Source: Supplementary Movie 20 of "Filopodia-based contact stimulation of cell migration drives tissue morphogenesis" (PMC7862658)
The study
The authors remove developing testes from Drosophila pupae (about 33 h after puparium formation), keep them in culture, and film the young muscle cells (myotubes) that move as a group over the testis surface. They test what Rho-family GTPases, actin regulators and cell contacts do in this movement.

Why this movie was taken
It is a close-up of myotubes at the front edge of the sheet, with no knockdown or drug mentioned. Green is the Rho sensor (Anillin Rho-binding domain fused to GFP), which reports active Rho1. Magenta is LifeAct-RFP, which marks F-actin in the myotubes and can bleach during filming. Spinning disc microscopy; three panels side by side. Printed labels point to "ring canals" (middle panel) and give a direction, "forward protrusion", pointing left (right panel); a yellow arrow in the left panel has no label. Frames are probably 2 min apart. The left clock reads 0 to 28 min, the right 0 to 36 min; the middle panel has no visible clock. The scale bar length is not stated.

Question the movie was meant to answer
Where and when does the Rho sensor signal appear in these cells, and how does it relate to what the cell edge is doing?

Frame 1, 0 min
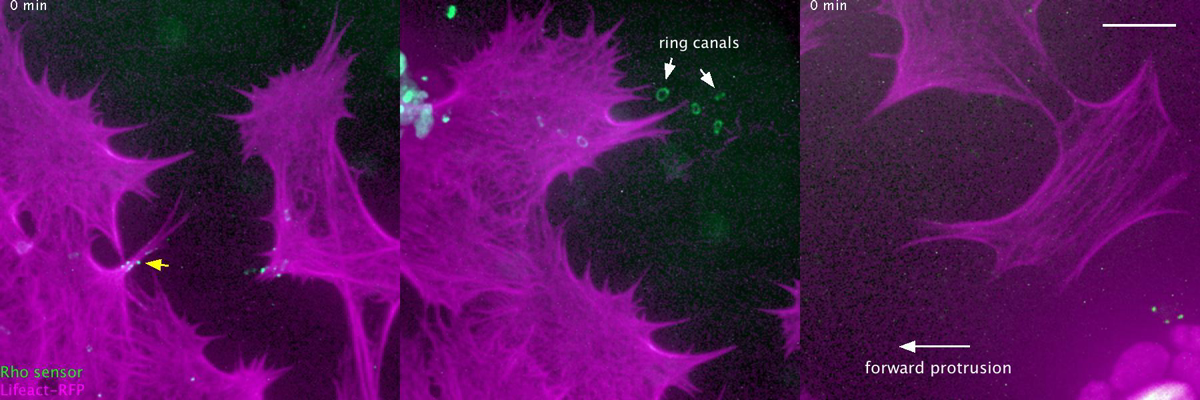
These are young multinucleate myotubes spreading as a sheet over the pupal testis, which they will wrap in muscle. A cell advances by pushing out actin-filled filopodia and attaching to the substrate, and its edge must also be pulled in. Active Rho1 is a good candidate for controlling that pull, since in other cells it drives myosin II contraction through Rok and actin assembly through formins, and testis myotubes need myosin II to migrate (PMC5769643). In fibroblasts, though, RhoA can be active at advancing as well as retracting edges (PMC4766498). The Anillin-domain sensor gathers where Rho1 is active, so filming it with LifeAct tests which edge it serves here.

At this moment the cells are spread and polarised into two kinds of edge: convex fronts bristling with filopodia, and smooth concave arcs lined by dense F-actin cables, which suggests edge under tension. Long actin bundles cross the cell in the right panel. The sensor does not line the whole edge. It sits in small puncta, clustered at the arrowed site where thin processes leave a concave notch, and at a corner of the neighbouring cell. A single frame cannot show whether those sites are retracting. The labelled ring canals lie beyond the myotube edge and a similar ring shows through the sheet, so they are probably bridges between germline cells underneath; male ring canals keep anillin and septins but lose F-actin and myosin (PMC3592921). Dim paired spots at and just beyond the neighbour's corner look like such rings seen side-on, so not every spot there need be edge signalling.

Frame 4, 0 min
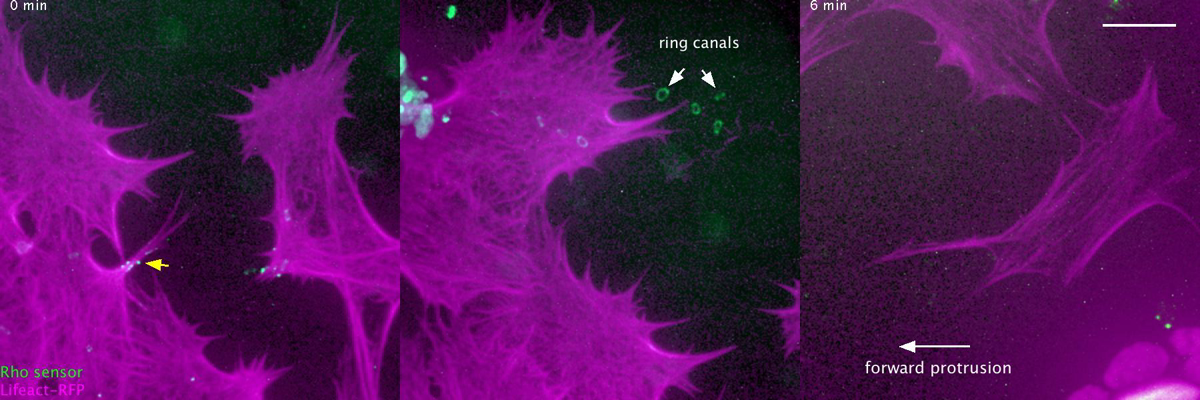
The myotubes in the right panel, the only one running so far (left and middle are held at 0 min), remodel opposite edges within 6 min. The lower cell pushes forward: its two-pronged front extends and narrows into one long, tapered process, with its F-actin-lined sides drawing together. That probably reflects filament growth at the tip plus bundling and tension behind it. Meanwhile the upper neighbour gives ground. Its pointed corner shortens and its smooth concave edge pulls back into a ragged margin, while the thin strands linking the two cells become sparser. The gap between them widens, as expected if an attachment had let go under tension, though release itself is not resolved.

The Rho sensor forms no bright puncta along either the growing process or this retreating edge. So Rho1 activity at retraction is not yet supported here; weak or brief activity could be missed. LifeAct dims overall, probably from bleaching, so fainter cables need not mean actin loss.

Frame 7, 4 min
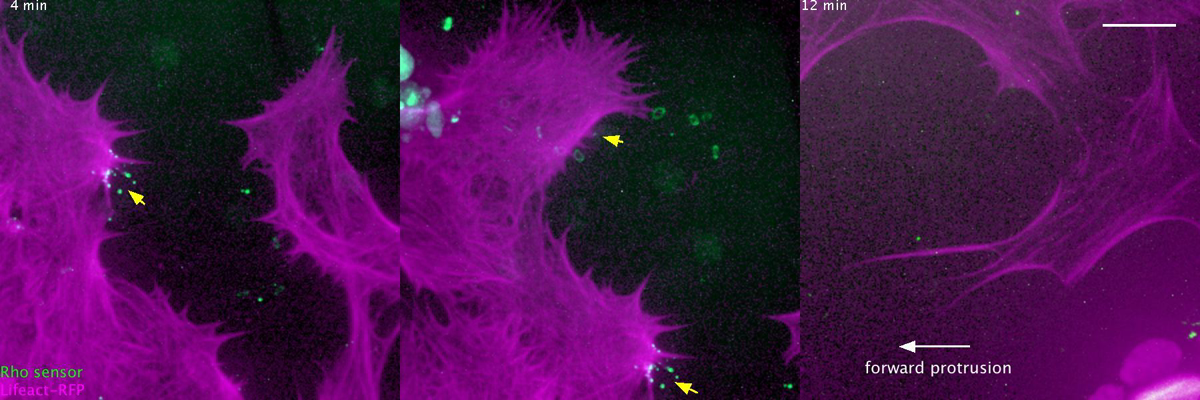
The myotubes now pull in narrow processes, and active Rho1 gathers where they do so. In the left panel, the strand joining the two sides of the notch fills with Rho-sensor puncta by 2 min, with more on the stump below. It has parted and collapsed into the edge by 4 min. The neighbour's puncta-marked corner also withdraws. In the middle panel, a long forked process carries no puncta at 0 min, is a short stump with sensor in it at 2 min, and by 4 min is a smooth, actin-lined edge. The lower spike there is the left panel's notch region again, because the two fields overlap, so notch and fork are two separate cases, not three.

This supports local Rho1 activity at retraction, probably driving myosin contraction, though membrane crowding in a collapsing process could also concentrate sensor. Puncta precede retraction at the notch and corner; at the fork 2 min steps cannot order them. Two kinds of sensor spot are left outside the edge. Small bright dots lie along the lost fork prongs and beside the collapsed strand, possibly membrane left behind at old attachments. Dim pairs at the neighbour's corner stay put while its edge slides off them, and a ring under the middle sheet is uncovered the same way, as expected of ring canals underneath.

The right panel's process extends further, by 12 min over half as long again as at the start, with no puncta on its F-actin. One bright dot lies just beside it at 12 min, faint at 10 min; whether it belongs to the process is unclear. The upper neighbour retreats without clear puncta, so retraction need not show visible clusters.

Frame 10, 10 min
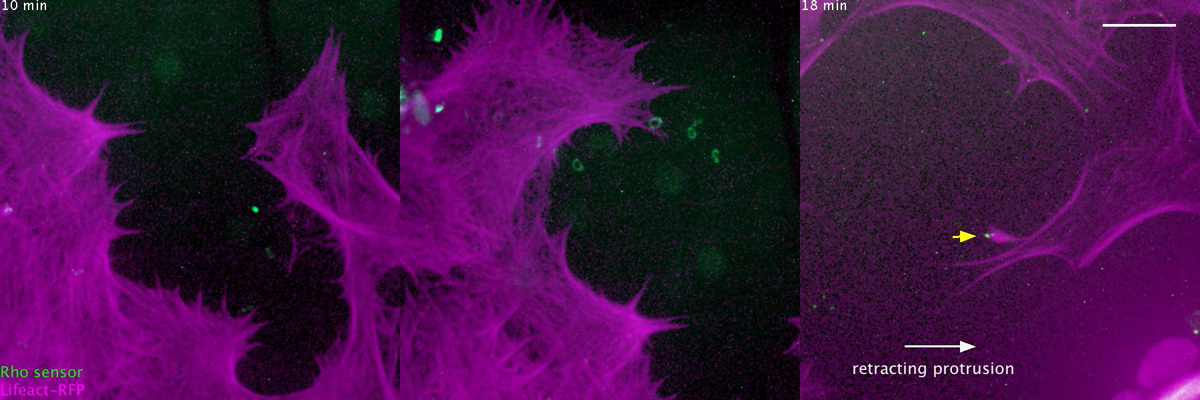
The myotube in the right panel now reverses its forward process, and active Rho1 appears on it as it does so. By 14 min the process has already lost about a third of its length, with a sensor punctum behind its tip. By 16 min it has collapsed into an F-actin-rich club capped by puncta, and it then retreats more slowly. It loses in 2 min nearly what it gained in the 12 min before, so this is a fast release or pull and not simply growth that stops. The same process extended without puncta on its F-actin, so this links Rho1 to retraction rather than protrusion. The first punctum appears only once shortening has begun, so 2 min steps cannot say which came first. Rho1 probably drives actomyosin contraction here, though membrane crowding could brighten the cap.

At the left notch, puncta dwindle by 6 min and are gone by 8 min, leaving an actin-lined edge, so Rho1 activity there is a short pulse that ends once the edge is drawn in. The neighbour's lower margin withdraws without clear puncta, leaving thin F-actin strands, probably retraction fibres, while a dense cable straightens behind it.

In the middle panel, the cell that lost its fork pushes its front out again without puncta, and its filopodia reach over one of the labelled rings by 10 min. The ring keeps its shape beneath them, which fits a germline structure under the sheet.

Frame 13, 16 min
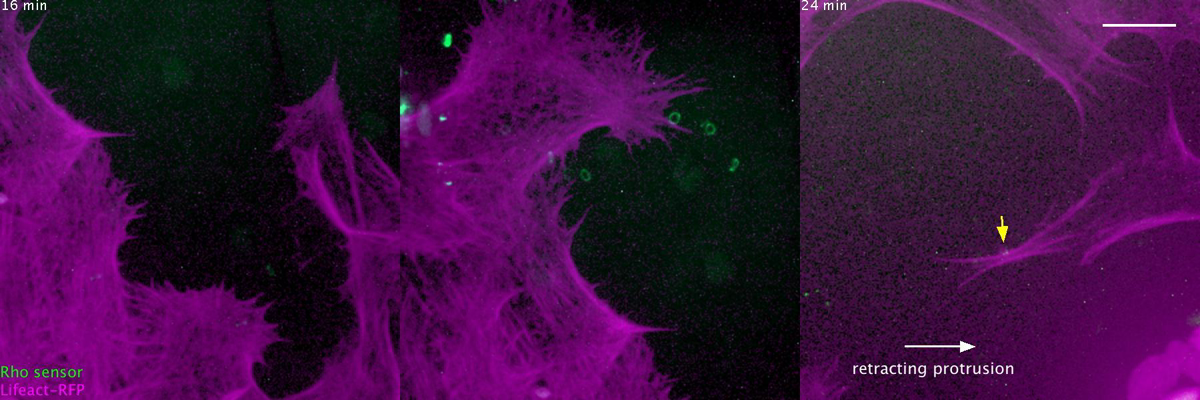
The myotube in the right panel finishes its retraction, and active Rho1 leaves with it. The F-actin club shortens slowly under its cap of Rho-sensor puncta, is a compact sensor cluster against the cell edge by 22 min, and by 24 min has merged with it, leaving only a faint trace of sensor. Thin actin bundles beside it persist without puncta, so the signal belonged to that process rather than the whole front.

A second, smaller pulse follows the same rule. The shared left/middle site carries a forked spike and a separate side spike at 12 min. By 14 min the side spike is gone and only one prong of the fork remains. The brightest punctum now lies just outside the F-actin edge where the side spike stood, with weaker ones at the fork's base; by 16 min they have vanished while the remaining prong still stands. Rho1 probably acts very locally, through brief actomyosin contraction. Membrane gathering, or sensor left behind as the spike withdraws, could also give these dots.

Filopodia along the neighbouring convex edge remodel without clear puncta. The left panel's frayed right-hand cell also withdraws without them along its edge, so visible clusters still do not mark every retraction.

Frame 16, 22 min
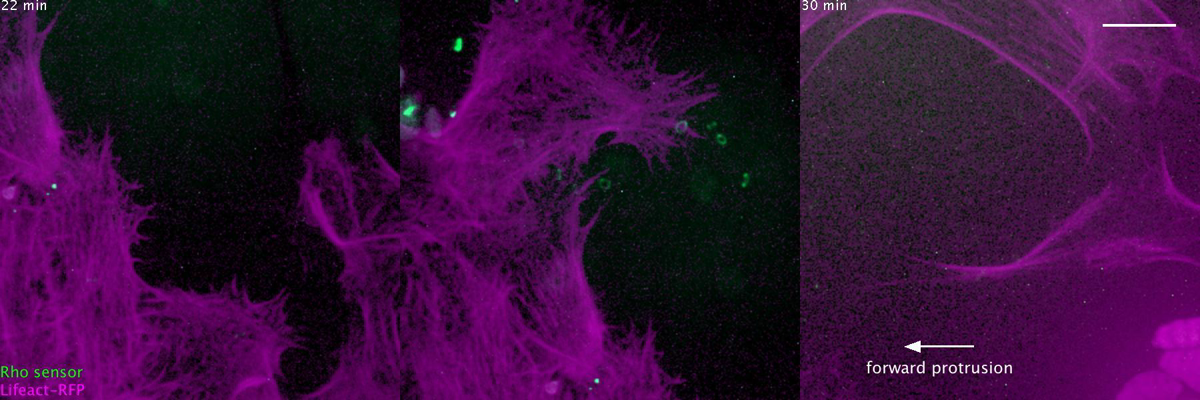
The myotube in the right panel switches its front from retraction back to protrusion, and active Rho1 is absent once it does. The last sensor trace on the splayed actin bundles is gone by 26 min. These are the bundles that flanked the retracted process, not the club itself. They draw together into one tapered process, and by 30 min thin tips reach clearly farther out, still without puncta. The new process therefore grows from neighbours that never carried clusters. This shows again that extension goes without puncta, but it does not show one process switching Rho1 off to regrow. Probably actin polymerisation at the tips wins once contraction beside them subsides.

At the shared left/middle site, the surviving prong now meets its partner's fate. It has shortened by 18 min, with a small sensor spot at the arrowed base, and by 20 min is reduced to stubs and the spot is gone. The neighbouring margin sends filopodia into the space without clear puncta there, so retraction and advance sit side by side. At 22 min two new puncta appear well inside the sheet, along the border between these two cells. That is a different site from the spike, and whether an edge is withdrawing there cannot be seen clearly.

The left panel's frayed right-hand cell loses its pointed corner. One sensor punctum appears on its side lobe at 20 min only, too brief to link firmly to that withdrawal.

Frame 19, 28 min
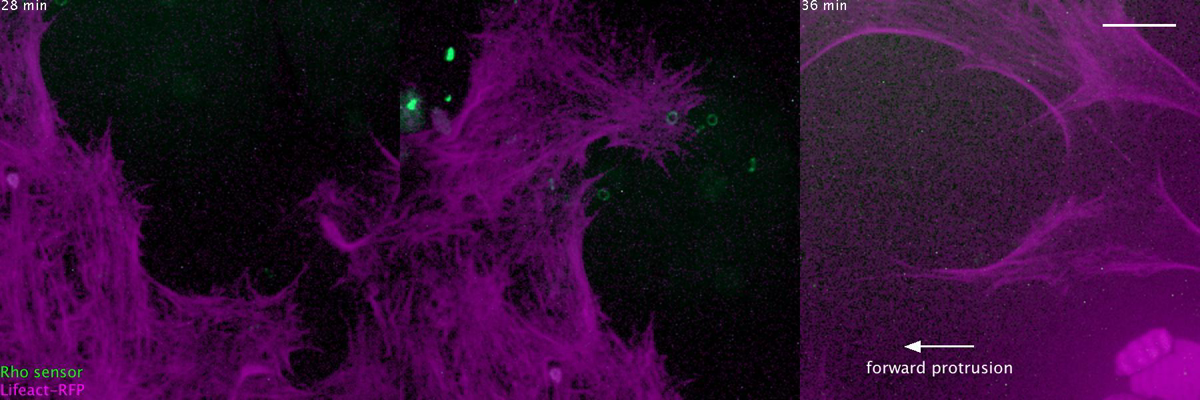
The frayed myotube in the left panel keeps drawing in without visible Rho1 clusters. Its side lobe shrinks step by step to a small ragged tuft, and the F-actin cable behind it shortens and thickens into a dense V. That fits bundled actin shortening under tension, with Rho1 either too diffuse for this sensor to show or not needed locally. Bleaching alone does not explain the lack of clusters, since the ring canals remain clear in the sensor channel. Puncta therefore mark some retractions, especially of narrow processes, but are not a general requirement.

The arrowed site stays quiet as the edge above settles into a smooth concave arc. The pair of puncta on the border between the two cells is gone by 24 min, and a single dot deeper in the sheet, beside a round body, is gone by 26 min. Neither lies at the free edge.

In the right panel the re-extended process roughly holds its length, still without puncta. Its side margin frays into short filaments and the upper neighbour's cable splits into separate strands, so actin remodelling also proceeds without sensor clusters. In the middle panel one labelled ring now lies beneath the advanced front and another remains in the open, both unchanged in form, which strengthens the case for a germline origin.

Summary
Myotubes spread over the testis as a sheet by pushing out filopodia and tapered processes while withdrawing others, often side by side in one cell. Smooth concave edges lined by dense F-actin cables look tensed between these sites. On the right clock, a myotube extends a long process until 12 min with no Rho-sensor puncta on its F-actin, though one bright dot lies just beside it at 12 min. The process has lost about a third of its length by 14 min, with a punctum behind its tip, then collapses by 16 min into an F-actin club capped by puncta, which merges with the edge by 24 min. The last sensor is gone by 26 min, and a new process, built from the bundles that flanked the old one, reaches out by 30 min. On the left clock, puncta fill a narrow strand by 2 min, the strand collapses by 4 min, and the puncta are gone by 8 min. A forked process in the middle panel shortens with sensor in its stump at 2 min and is gone by 4 min. Smaller pulses follow at the left site at 14 and 18 min. Active Rho1 probably drives brief, local actomyosin contraction; testis myotubes do need myosin II to migrate (PMC5769643). A frayed neighbour withdraws until 28 min without lasting clusters.

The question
The movie answers this partly. Rho-sensor puncta appear at the tips, bases and stumps of narrow processes as they retract, and are absent from the F-actin of the right-hand process while it extends. The best evidence is that single process: no puncta on it up to 12 min, a capped club at 16–22 min. The process that extends next, at 30 and 36 min, also has none, but it grows from neighbouring bundles. The left notch and the middle fork support the link at 0–4 min; the lower spike of the middle panel is the left site again, because the two fields overlap. Puncta precede collapse at the notch, but 2 min steps leave the order open elsewhere. Several retractions lack clear puncta, few sites are shown, and without a perturbation or membrane control, the movie cannot show that Rho1 causes retraction.

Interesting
First, sensor spots without F-actin outside the edge are of two kinds. Dim rings and pairs persist for many minutes while myotube edges slide off or over them, so they are probably germline ring canals, which in males keep anillin and septins without F-actin (PMC3592921). Small bright dots instead appear where a process has just been, along the lost fork prongs at 2 min, beside the notch at 4 min and where a side spike stood at 14 min. They could be membrane torn off at old attachments. I am fairly confident of the rings and unsure of the dots. A membrane marker with an integrin or adhesion marker, expressed only in myotubes, would test the second.

Second, the frayed left-panel cell withdraws while its F-actin cable shortens into a dense V by 22–28 min, with no lasting Rho clusters, although ring canals stay clear in the sensor channel. Wide edges may shorten under diffuse Rho1 activity, or collapse passively after detaching. The lack of clusters is fairly clear, the mechanism is not. Imaging myosin II, cutting the cable by laser and inhibiting Rok during such close-up filming would test this.

Third, one front re-extends within about 6 min of finishing its retraction, using actin bundles that stood beside the retracting process and never carried clusters. Those bundles could serve as a scaffold for the next process, and Rho1 may act on one process while sparing its neighbours a short distance away. I am moderately confident of the sequence, from one cell only. Faster imaging with formin or Arp2/3 markers, and optogenetic Rho1 activation at a growing tip, would test it.

